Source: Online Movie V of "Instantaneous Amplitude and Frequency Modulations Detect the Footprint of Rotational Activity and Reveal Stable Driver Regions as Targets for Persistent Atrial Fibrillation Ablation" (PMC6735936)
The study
The authors develop algorithms that use amplitude and frequency changes in a single electrical or optical signal to look for signs of rotational activity, and test them in simulations, sheep hearts, pigs and patients.

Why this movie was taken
It is part of the test on isolated, Langendorff-perfused hearts of sheep with persistent atrial fibrillation induced by high-rate atrial pacing. The left atrial free wall is mapped from the epicardium with the voltage dye Di-4-ANEPPS; blebbistatin stops contraction. Single panel, 80×80 mapped pixels about 0.43–0.62 mm apart, poor areas masked black. Colours appear to show action-potential phase over the tissue image (no colour key). In the related figure, white + marks are pixels flagged by the algorithm. Printed clock 0 to 4990 ms.

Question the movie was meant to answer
What activation patterns cross the mapped surface over time, and where and when, if at all, does the algorithm flag pixels?

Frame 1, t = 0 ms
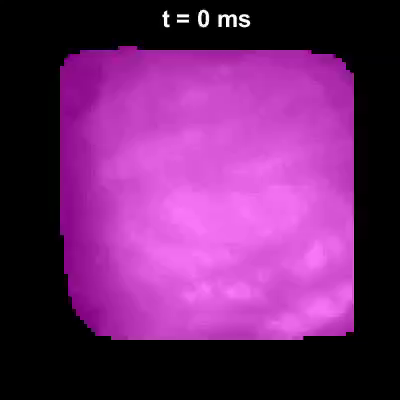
The system is the left atrial free wall of an isolated, perfused sheep heart in persistent atrial fibrillation, seen from the epicardium across roughly 3 to 5 cm. Each atrial myocyte fires when sodium current depolarizes it, recruits neighbours through gap junctions, then stays refractory until potassium currents repolarize it. That refractory tail normally lets one wave sweep the atrium and die out. In a related sheep model, sustained rapid pacing shortened the refractory period, and animals that developed stable fibrillation also had slower conduction and more fibrosis than sham animals (PMC13602041), so waves can become short enough to re-enter tissue that has just recovered. Di-4-ANEPPS in the membranes reports voltage, and blebbistatin uncouples contraction so the wall stays still. The experiment asks whether waves here pass through, break or rotate, and whether the algorithm flags rotation from single-site signals.

At 0 ms the whole mapped wall shares one phase, with no wavefront, no convergence of phases around a pivot and no flagged pixels; the shading follows the underlying tissue image rather than voltage. Sister recordings from this series open with the same uniform value, so this is most likely where the phase calculation starts, not a quiet, fully recovered atrium. This frame therefore says nothing yet about rhythm or direction of spread.

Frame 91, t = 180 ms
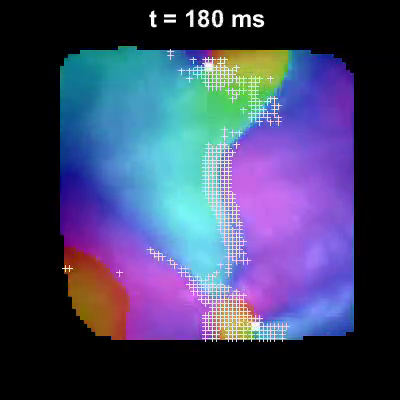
The left atrial wall is activating as two territories out of step, which gives fibrillating waves room to curl around recovered tissue. One wave enters the left-hand territory from below, sweeps up and then across, and by 90–120 ms stops at a central seam. Myocytes beyond the seam had fired earlier, so they are probably still refractory; fixed fibrosis or poor coupling could also contribute. Left-hand myocytes return to the same phase after about 140-160 ms, roughly 6–7 Hz.

Phases converge at white squares, probably phase singularities, at both ends of the seam. Around the upper one, near the top margin, phase makes about one counterclockwise turn by 180 ms, so re-entry there is already plausible. The lower wave tip turns clockwise by about three quarters as it drifts toward the seam's lower end, then is lost after 150 ms. By 180 ms a small newly activated patch faces recovering right-hand tissue there, another possible re-entry path.

Flags appear together between 30 and 40 ms, before one full cycle has been shown, so the algorithm probably uses later samples as well. They then largely persist along the seam and its ends, so they may also mark block or colliding waves.

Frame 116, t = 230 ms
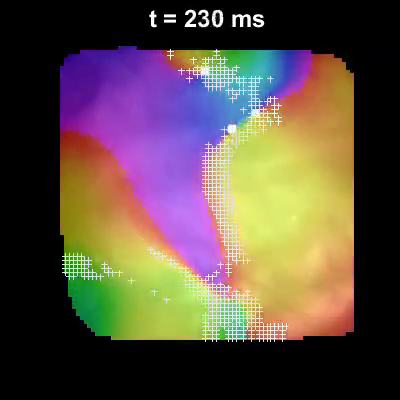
Both territories now re-excite, though by different routes. Right of the seam, activation appears by 190 ms as two separate patches, one beside mid-seam and one near its lower end; they merge by 200 ms and most of that wall has activated by 220 ms. Re-entry around the lower end could feed the lower patch, but the mid-seam patch suggests another input, perhaps breakthrough from deeper layers. Such rapid spread may also partly reflect myocytes already near the same phase.

On the left, the wave climbs the outer side at roughly 0.3–0.4 m/s but barely advances toward the seam, where myocytes fired last and are probably less recovered. By 230 ms a thin activated rim borders the seam's left side, possibly slow conduction across it, which would argue against complete fixed block.

Singularities at the lower end come and go, and an oppositely rotating pair appears beside the upper seam at 230 ms. The topmost pivot stays in place and phase has now turned counterclockwise around it about one and a third times since 20 ms, so it is a sustained, small-field rotation candidate. New flags at the lower-left margin, without a singularity, accompany passing activation there.

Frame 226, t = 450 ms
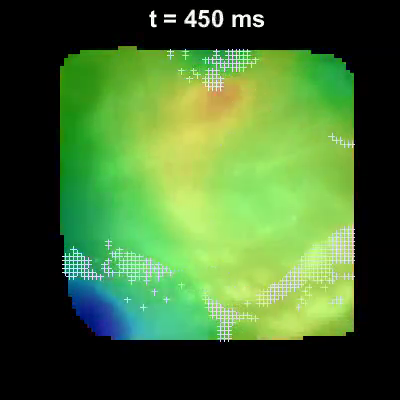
The left atrial wall moves from two competing territories toward near synchrony, because the territories cycle at different rates. Left-side myocytes re-excite after about 160-170 ms, right-side ones after roughly 200 ms, so the left-hand wave catches up. By 450 ms the mid-seam phase jump has dissolved, which favours functional refractory block over a fixed fibrotic barrier, although rate-dependent poor coupling remains possible. The last activation starts from the lower-left side, the upper-right corner and a separate patch in the right-hand wall by 390 ms, and closes on myocytes just below the top.

Near the top, the wavefront passes from left of the singularity to below, right, above and back to left between 230 and 380 ms: about one more counterclockwise turn, matching the left-side cycle and bringing the total to more than two since 20 ms. At 410 ms a second singularity lies nearby, and by 420 ms neither remains, so they probably annihilated or left the field.

Flags outlast the upper singularity, fade at the seam, and form a new lower-right band without visible rotation. They probably reflect a time window rather than the instantaneous pattern.

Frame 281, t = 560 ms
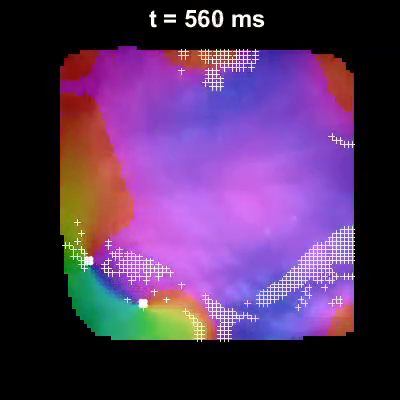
The near-synchrony breaks when a wave invades from the lower-left corner ahead of the rest of the wall. Myocytes there activate at about 490 ms, perhaps fed from outside the field or by breakthrough. By 520 ms the front stalls along a diagonal line, probably because the myocytes beyond are still recovering, though locally poor coupling could contribute.

Two adjacent singularities appear on that line and move apart by 540 ms, as expected when a wave breaks in its middle and leaves two free ends, usually of opposite rotation. The wave continues around one end up the left wall, while the other arm advances along the bottom and slows after 540 ms. This geometry could support figure-of-eight re-entry, but neither end completes a turn. By 560 ms separate activations also appear at the top, upper corners and lower right, so several inputs now compete.

Flags beside the break preceded the singularities, while the lower-right band persists without any. Flagging therefore may mark susceptible tissue or earlier activity as well as current rotation.

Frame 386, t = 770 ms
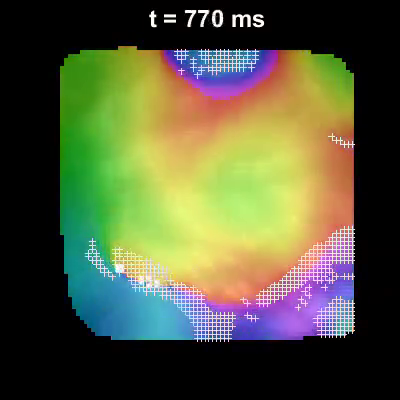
The atrial wall runs through a full cycle as mostly one unit, so the possible figure-of-eight circuit did not establish itself. By 600 ms both singularities have gone and the stalled front is a smooth gradient, meaning myocytes beyond it fired some tens of milliseconds late. The centre returns to the same phase after about 160-170 ms.

The lower-left corner leads again at about 665 ms. Its wave climbs the left wall, but is held up along nearly the same diagonal at 700 ms. The repeat makes fibrosis or poor coupling there more likely, though late-firing, refractory myocytes could also produce it. Most of the centre activates by 740 ms. The top patch and lower-right tissue lag, leaving a steep phase border around the top patch by 740 ms.

Several singularities lie along the diagonal from 710 ms to 770 ms, on tissue flagged beforehand, but none completes a turn. The flagged top and lower-right areas show no singularity at 740-770 ms, so flags there may mark delayed activation.

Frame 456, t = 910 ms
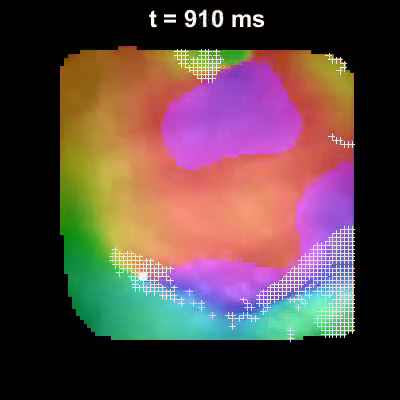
The lower-left wall now appears to sustain re-entry: activation circles a core on the diagonal almost once, clockwise, at about 150-155 ms per turn. The front passes right of the core at 770 ms, sweeps the bottom tissue into the lower-left corner by 820-840 ms, climbs the left wall by 860-890 ms, and excites the centre to reach the core's right side again by 910 ms. Its period matches the left-side cycle, so recovering myocytes are probably re-excited by the returning wave. This weakens my earlier suggestion that an outside source feeds this corner. The singularity wanders along the diagonal and is sometimes marked at several points, so the core is not firmly anchored, and one turn does not prove stability.

The late top patch finally activates from 820 ms, right side first. A counterclockwise singularity at its left edge moves across the patch's lower border and turns by about two thirds by 900 ms; no pivot is marked at 910 ms. The patch's delay therefore gives the wave a second place to curl, although so close to the mapped margin the full path cannot be seen.

Flags coincide with the diagonal core and contract around this upper pivot, but the lower-right band still lacks sustained rotation.

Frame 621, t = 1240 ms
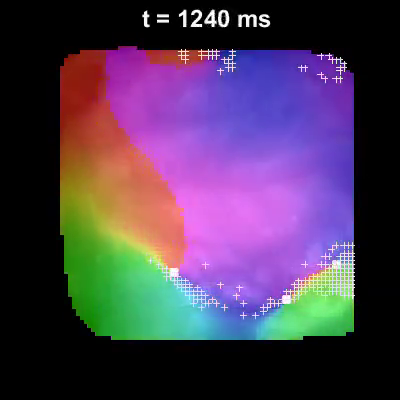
The left atrial wall settles into a repeating pattern of roughly 170-180 ms (5.5-6 Hz), anchored to a V-shaped line along its lower part. The lower-left wave repeats its clockwise course: the corner fires by 1020 ms and again by 1190 ms, then the left wall, the centre, and last the right side. Its pivot stays near the diagonal for more than two turns in all, is absent at 1130-1160 ms, then returns, so re-entry is recurrent rather than unbroken. The pivot at the late top patch reappears by 920-930 ms and completes about one counterclockwise turn overall before it is lost after 1000 ms.

From 960 ms a counterclockwise pivot also sits on the right limb of the V, resembling figure-of-eight re-entry with the lower-left core. Phase turns around it almost once by 1110 ms, and again from 1170 ms. At 1180 ms the bottom tissue has fired first, with activation facing both lower corners. The right-hand arm still fails to drive the wall: by 1240 ms a steep front borders not-yet-activated tissue between two singularities, and the right wall fires from the centre instead. Recurring delay on this line favours fibrosis, poor coupling or abrupt fibre change, though late-firing refractory myocytes could contribute.

Flags thin at the top and persist along the V, where the lower-right band now holds pivots, so my earlier view of it as rotation-free no longer stands.

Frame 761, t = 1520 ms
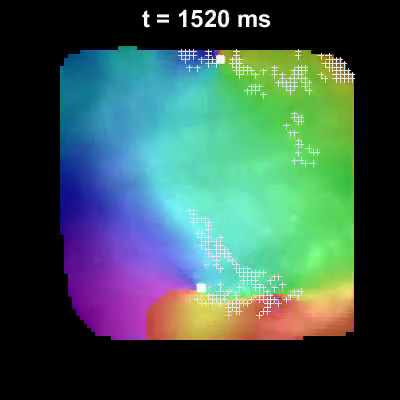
Re-entry on the lower-left wall now looks sustained rather than merely recurrent. A singularity is present at every moment, staying close to the diagonal's lower end, while activation circles it clockwise about one and a half times: bottom tissue, left wall, centre, right side, then bottom again by 1330 and 1520 ms. The cycle has lengthened to about 180-190 ms, perhaps because the wave takes a longer path around its core or conducts more slowly near it.

Phase completes about one turn around the opposite-rotating partner between 1170 and 1370 ms, and the wave runs down the corridor between the two pivots, as in figure-of-eight re-entry. The partner is gone by 1380 ms, so one circuit dominates. Lower-right myocytes trail the right wall by roughly 80-90 ms in one cycle but about 25-35 ms in the next. This shrinking delay suggests that incomplete recovery contributed to block there, not fixed fibrosis alone.

Flags now cluster around the active core, with a strand above it, while the lower-right band largely clears only by 1510-1520 ms, well after its first pivots, supporting a time window. Upper-right flags spread; a top singularity appears on flagged, late-firing tissue, without a demonstrated turn.

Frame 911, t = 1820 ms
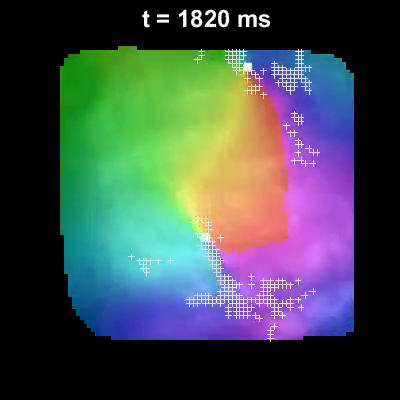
The lower-left re-entry keeps driving the left atrial wall, completing nearly two more clockwise turns: bottom tissue, left wall, centre, right side, bottom again at about 1660 ms, then round to the right of the core by 1820 ms. The cycle stays at roughly 170-190 ms, so the lengthening seen in the previous turns has persisted rather than reversed.

The pivot is not anchored. After hovering near the diagonal's lower end, briefly with extra singularities at 1550-1590 ms, it moves about 6-8 mm up the strand between 1770 and 1820 ms. Tissue flagged beforehand now holds the core, probably because uneven recovery or poor coupling along this line lets the wave tip slide.

By 1820 ms the front spans this core and a counterclockwise tip at the top, resembling figure-of-eight re-entry. The top pivot makes only about two thirds of a turn before it is lost after 1630 ms, however, and returns steadily only from 1770 ms, suggesting a wave repeatedly breaking against late-firing tissue rather than a second sustained circuit.

Flags clear from the upper-right corner and thicken below the core, while new ones on the lower-left wall accompany passing fronts without a local singularity.

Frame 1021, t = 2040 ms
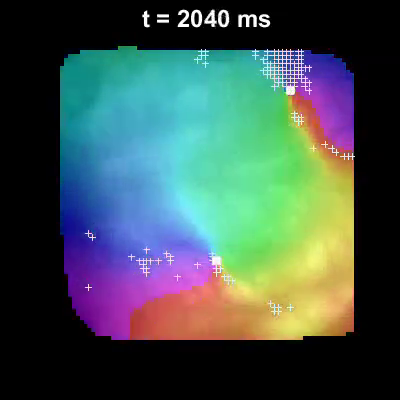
The left atrial wall now carries two counter-rotating circuits, so a figure-of-eight arrangement is better supported than before. A shared wave runs rightward through the centre, then splits: one arm turns clockwise through the bottom tissue and up the left wall, while the other turns counterclockwise through the late upper-right corner and along the top. Both return in about 180 ms. The top singularity is missing from 1930 to 1960 ms and reappears several millimetres to the right, so its tip may have slipped past the mapped edge or re-formed.

The lower core loops within roughly 3-5 mm and returns near its starting place each turn. These loops stay well above the diagonal's lower end where the core sat before, so the slide up the strand has moved the circuit by some 4-6 mm and not merely been part of one meander.

A late pocket at the lower-right margin around 1860-1890 ms is absent one cycle later, favouring incomplete recovery over fixed block.

The top singularity moves onto already flagged tissue, whereas lower flags thin despite continuing rotation, so fewer flags do not mean the circuit has ended.

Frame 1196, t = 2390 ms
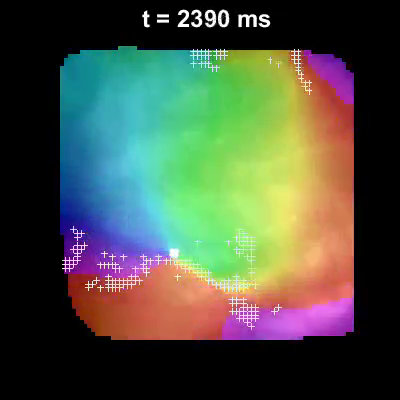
The figure-of-eight arrangement gives way to a single dominant circuit. A lower pivot is present throughout as activation circles it clockwise twice: left wall, centre, right side, bottom tissue, then left wall again, at about 170-200 ms per turn. The upper pivot is lost at 2070-2100 ms, returns at 2110-2170 ms for little more than a third of a counterclockwise turn, then disappears. The late upper-right corner still lags, but its border smooths, so myocytes there have probably recovered enough to follow the main wave. A top-margin singularity at 2290-2330 ms makes no turn.

On top of its looping, the core shifts roughly 3-5 mm per turn toward the lower-left wall. The steep phase border trailing to its right suggests the wave rounds an extended line of slow conduction or block, not a point. Between 2170 and 2210 ms the pivot is marked near the right end of this line, with a short-lived pair, before settling back on its left part, as expected if the wave turns around the line as a whole.

Flags spread along that line and the lower-left wall. The upper-right flags persist until about 2360 ms, nearly 200 ms after their singularity vanished, again supporting a time window.

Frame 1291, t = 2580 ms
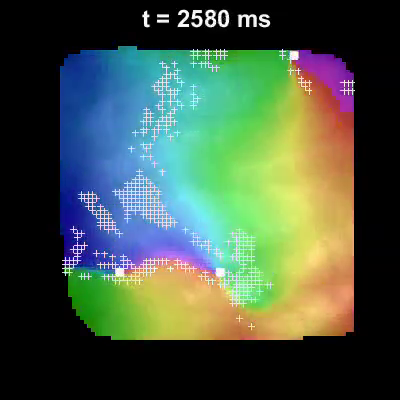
The clockwise re-entry persists, but its core jumps rather than drifts. After the front climbs the left wall at 2450 ms, a paired singularity appears near the lower-right end of the line as the wave crosses it. The old core and the new partner of opposite rotation close on each other and are both gone by 2490 ms, probably by annihilation, leaving one clockwise pivot about 9-14 mm to the right. The lower-left shift of the core was therefore not lasting.

The lower-left corner fires near 2530 ms, before the right-hand front has come round, which reopens the possibility of input from outside or deeper layers. This beat follows the last by only about 150 ms, against about 175-180 ms for the left wall, so the wall above is probably still refractory. By 2580 ms the wave stops at the outer edge but bulges up through mid-line, between two oppositely rotating singularities. This is a possible new figure-of-eight, with no turn completed by the left one.

The core landed beside previously flagged tissue. Large flagged patches appear on the left wall from 2490 ms, after the front passes, without singularities.

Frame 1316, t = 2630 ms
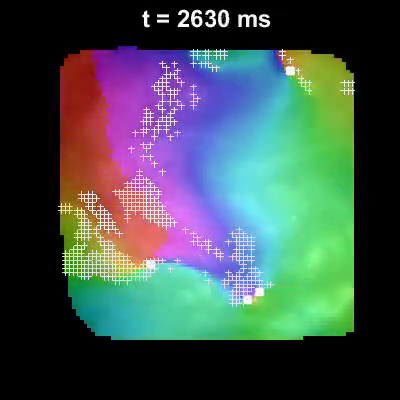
The wave held up on the lower-left line now gets through at its outer end instead of the middle. The mid-line bulge stalls; its counterclockwise flank is gone by 2600 ms, while its clockwise flank moves left and is last seen there at 2600 ms, so the possible figure-of-eight fails. Myocytes at the outer edge fire from about 2600 ms, roughly 175-180 ms after the left wall last activated. This supports the earlier block there being refractory.

The new wave turns clockwise up the left wall, with its tip moving some 3-4 mm along the line by 2630 ms. A clockwise pivot therefore sits on the left from 2610 ms; it may be the old flank carried quickly along the steep phase step, where a pivot's position is poorly fixed, or a new break. The wave's last climb to the top is too fast for conduction alone; those myocytes were probably already near the same phase.

A close singularity pair at lower right encloses a tiny late pocket that does not expand, while the upper-right tip makes a partial counterclockwise turn. Flags thin where the bulge failed and thicken behind the new left-hand front, beside its pivot.

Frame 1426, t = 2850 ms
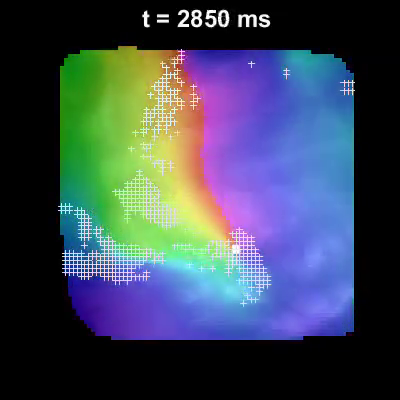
The left atrial wall returns to one clockwise circuit. A single singularity is marked at nearly every moment from 2660 ms, while activation passes centre, right side, bottom tissue, left wall and centre again. The pattern at 2670 ms nearly repeats at 2850 ms, a cycle of about 180 ms. The left-hand pivot was transient, because by 2660 ms it had either slid along the line or annihilated with one of the lower-right pair. The core shifts 4-6 mm left by 2810 ms and returns by 2850 ms.

Myocytes above the line again delay the front at 2780-2810 ms, while the outer edge leads, favouring slow or poorly coupled tissue there. The lower-left corner fires near 2710 ms, before the bottom tissue between it and the core, so rotation may not be its only input.

The upper-right corner still fires late but without a singularity, and its flags thin. Flags thicken around the core, yet those on the left wall persist without a pivot.

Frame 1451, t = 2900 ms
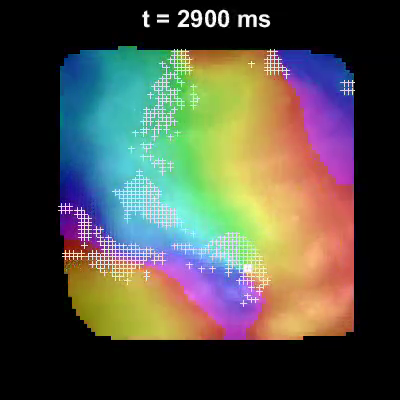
The clockwise wave still circles its lower core, but a second activation in the lower-left corner now pre-empts its return path. The main front crosses the centre toward the right at roughly 0.3-0.45 m/s. It reaches the bottom by 2880 ms, too quickly there for conduction alone, so those myocytes were probably already near the same phase.

The lower-left corner also fires at about 2875 ms, while myocytes between it and the core remain unactivated; by 2900 ms the two fronts close on that wedge from opposite sides. This repeats the corner's early firing near 2530 and 2705 ms, at intervals of about 165-180 ms. The corner therefore keeps time with the circuit rather than outpacing it: one early beat may have advanced it, and input from outside the field or deeper layers remains possible. If the fronts collide, the corner wave, not the circulating one, will re-excite the left wall.

The core shifts about 3-4 mm toward the lower right on flagged tissue. The upper-right corner lags again, with only a fleeting singularity; new flags appear at the top near its border, while corner flags thin as activation passes.

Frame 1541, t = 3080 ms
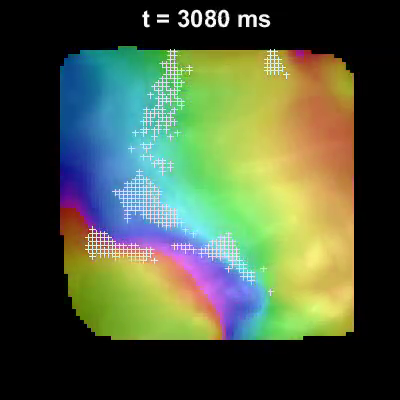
The clockwise circuit completes about one more turn, in roughly 170-175 ms, and then loses its visible pivot. The core stays within about 3-4 mm until 3050 ms, then runs some 5-7 mm toward the bottom margin by 3070 ms and is gone at 3080 ms. The two fronts close on the bottom wedge by 2930 ms, and the left wall re-excites outer edge first, so the corner wave probably feeds it, with the front crossing the centre by 3020 ms.

The corner fires again near 3045 ms, about 170 ms later. This time the right-hand front does not visibly enter the wedge, whose myocytes still lag at 3080 ms between the corner front and already-activated right-hand tissue. The wave tip therefore follows the edge of this late wedge out of view, and the circuit may either block there or continue beyond the lower margin.

Upper-right myocytes catch up, re-firing after only about 130 ms, which favours functional delay over fixed block. The top singularity at 2920-2950 ms is fleeting.

Core flags thin, whereas the left-wall strand persists without a pivot.

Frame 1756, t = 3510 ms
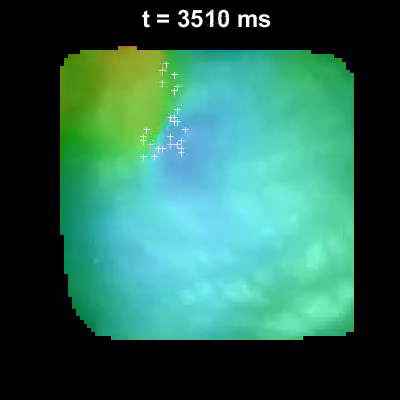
The dominant re-entry moves from the lower wall onto the flagged left-wall strand, then ends. As the late bottom wedge fires, a clockwise pivot reappears on the lower line at 3090 ms with a short-lived partner, slides up that line by 3130 ms, and is next seen at the strand's lower end at 3140 ms, so the same circuit has probably shifted along one line of delay. Activation circles the strand pivot clockwise nearly twice by 3460 ms as it climbs some 10-14 mm. A singularity pair near the top at 3290-3300 ms is brief; from 3360 ms a counterclockwise one forms a figure-of-eight with the main pivot and turns about half way.

Activation crosses the strand slowly between the two pivots, then fans across most of the wall. The upper-left myocytes cycle at roughly 160-170 ms, the rest nearer 190 ms. The pivots close to about 3 mm by 3440 ms and are gone by 3470 ms. They probably annihilated when this narrow path blocked, leaving a phase step.

The lower V smooths by 3300 ms and the corner stops leading by 3370 ms, favouring functional delay over fixed fibrosis there.

Strand flags preceded the pivots and thin once these vanish, whereas the lower flags outlast their core and clear by about 3260 ms.

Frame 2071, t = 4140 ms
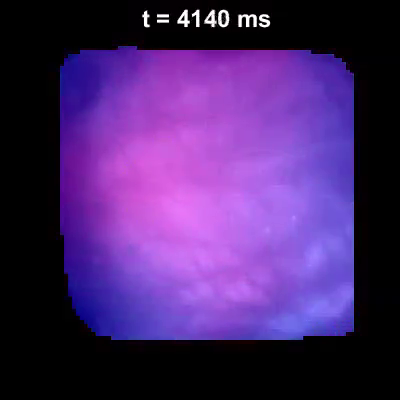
The left atrial wall drops out of re-entry into nearly unified activation, because the lagging upper-left territory catches up. After the pivots vanish, upper-left myocytes trail the centre by roughly 50-55 ms, with the front at a sharp border along the old strand at 3620 ms. They then cycle slightly faster (about 170-185 ms against 185-190 ms for the centre), so by 3930 ms the delay is 25-40 ms and a smooth gradient, and by 4140 ms only 10-20 ms. That favours incomplete recovery over a fixed barrier, though poor coupling may have helped.

Myocytes from the upper centre through mid-wall now lead, and both sides and the lower-right margin follow over some 40-50 ms. This pattern suggests an input from beyond the top or breakthrough from deeper layers. The roughly 185-190 ms rhythm continues, so fibrillation may persist elsewhere in the atria.

No singularity appears at any moment, yet flags first thicken on the delayed border, then shrink and clear by 3850 ms, about 380 ms after the last pivot. The algorithm may therefore be reporting the preceding rotation or the residual delay.

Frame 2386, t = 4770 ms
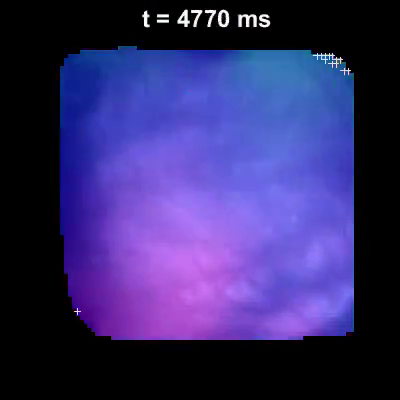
The left atrial wall stays free of visible re-entry, but its lead shifts from the centre and upper margin to the lower and lower-left myocytes. By 4440-4460 ms the lower centre is ahead and the upper-right is late. From then on a smooth gradient runs upward, with the upper-right corner trailing by roughly 40-50 ms; across about 3-4 cm this is 0.7-0.9 m/s, compatible with ordinary conduction. Lower-left myocytes cycle at about 200-210 ms and most of the wall nearer 215-220 ms, so the faster region gradually takes over. The slower rhythm suggests that fewer wavelets compete.

My suggested input from beyond the top was therefore not lasting; the source is now probably below the field or breakthrough from deeper layers.

Flags return at the late upper-right corner by 4390 ms and spread by about 4710 ms, with one at the lower-left edge from 4660 ms. No singularity accompanies them, and the last visible pivots ended about 0.9 s earlier. This favours changing cycle length or delay over lingering rotation, although rotation outside the field remains possible.

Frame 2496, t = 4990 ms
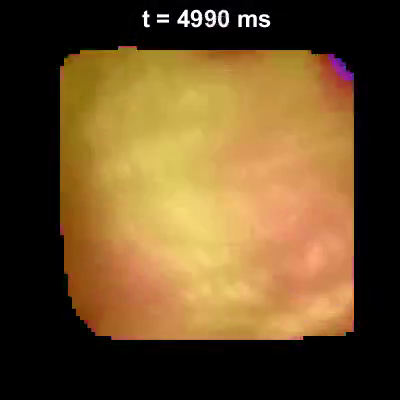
One more wave crosses the left atrial wall without visible re-entry. Lower-centre myocytes lead, and by 4810 ms the front spans mid-wall, bulging upward left of centre; by 4840 ms it has passed through the upper wall. A small patch at the top margin fires ahead of its neighbours, so a second input from beyond the top or from deeper layers is likely. Both upper corners follow last. Most myocytes return to a similar phase after about 190-200 ms, so the slowing of the previous cycles is easing at most, and the shortest values fall in the final tens of milliseconds, where phase is least reliable.

At 4990 ms almost the whole wall takes one phase, except the upper-right corner, and the lower-left lead vanishes within 40 ms. A sister recording also ends in nearly uniform phase, as this one began, so this is probably an end-of-record effect of the phase calculation, not sudden synchrony or termination of fibrillation.

Flags stay fixed on the late upper-right corner and lower-left edge through 4980 ms with no singularity, then disappear together at the final frame, which therefore cannot be read as recovery there.

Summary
The fibrillating left atrial wall alternates between re-entry and passive following, because each wave meets myocytes at different stages of recovery. Sodium current and gap-junction coupling carry activation forward; refractory or poorly coupled tissue breaks it, and free ends may curl back. Two out-of-step territories (20-410 ms) carry a counterclockwise pivot near the top for more than two turns, then nearly synchronize by 450 ms. From 740 ms, a clockwise circuit forms along the lower-left line. After a brief gap near 1130-1160 ms it runs for about eleven turns until 3070 ms, with a meandering, jumping core and cycles mostly of 160-190 ms. Counterclockwise partners join it at the lower right (960-1370 ms) and near the top (around 800-1000 and 1770-2060 ms). The clockwise pivot then slips to the lower margin, reappears, and shifts onto the left-wall strand, where it turns nearly twice (3140-3460 ms) and is lost. The delayed upper-left myocytes catch up, the lag falling from about 50 ms to 10-20 ms by 4140 ms, and broad waves cross at roughly 180-230 ms. Fibrillation may continue elsewhere.

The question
The movie answers this partly. Activation is clear: broad waves, block, counterclockwise rotation near the top (20-410 ms), clockwise re-entry (740-1120, 1170-3070 and 3090-3460 ms), a transient figure-of-eight (about 1770-2060 ms), then waves without pivots from 3470 ms. Phase pivots on a line of block can be false positives (PMC13705599), so circuits that complete repeated turns are stronger evidence than brief markers. The algorithm flags pixels from 30 ms, often near pivots: the lower-left diagonal at 770 ms, the upper-right pivot at 2040 ms, and the core at 2900 ms. Flags also mark the late top and lower-right tissue at 770 ms, the left wall at 2900 ms and the upper-right corner at 4770 ms, where no pivot is visible at the time. A flagged site typically stays flagged for about 270 ms, more than one cycle, and the first flags appear before one cycle has passed. Flags therefore report a time window that overlaps rotation without matching it moment by moment. Without the length of that window, accuracy cannot be judged; the uniform first and last frames are probably calculation artefacts.

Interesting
1. Lower-left myocytes fire ahead of the returning wave near 2530, 2705, 2875 and 3045 ms. One short interval (about 150 ms) starts this; afterwards they cycle at about 172 ms, no faster than the circuit (about 168 ms). A single early beat, from outside the field or from deeper layers, may have advanced the corner so that it kept pre-empting the circuit. Moderate confidence in the early firing, low in the cause. Test: simultaneous endocardial and wider epicardial mapping, with local cooling of the corner.

2. The lower V repeatedly delays or breaks waves, yet conducts smoothly by 3300 ms. Incomplete recovery, perhaps superimposed on fibrosis or abrupt fibre change, could explain this. Moderate confidence in functional block. Test: pace across it at several rates and directions, measure action-potential duration, then register histology.

3. Left-wall flags appear at 2490-2510 ms, about 650 ms before a pivot settles there. Changing amplitude or cycle length may mark vulnerable tissue. A window that looks ahead could do the same, and the flags at 30 ms suggest that the algorithm uses later samples; chance overlap is also possible. Low confidence. Test: rerun the algorithm on past data only and compare flag-to-pivot timing with shuffled maps.

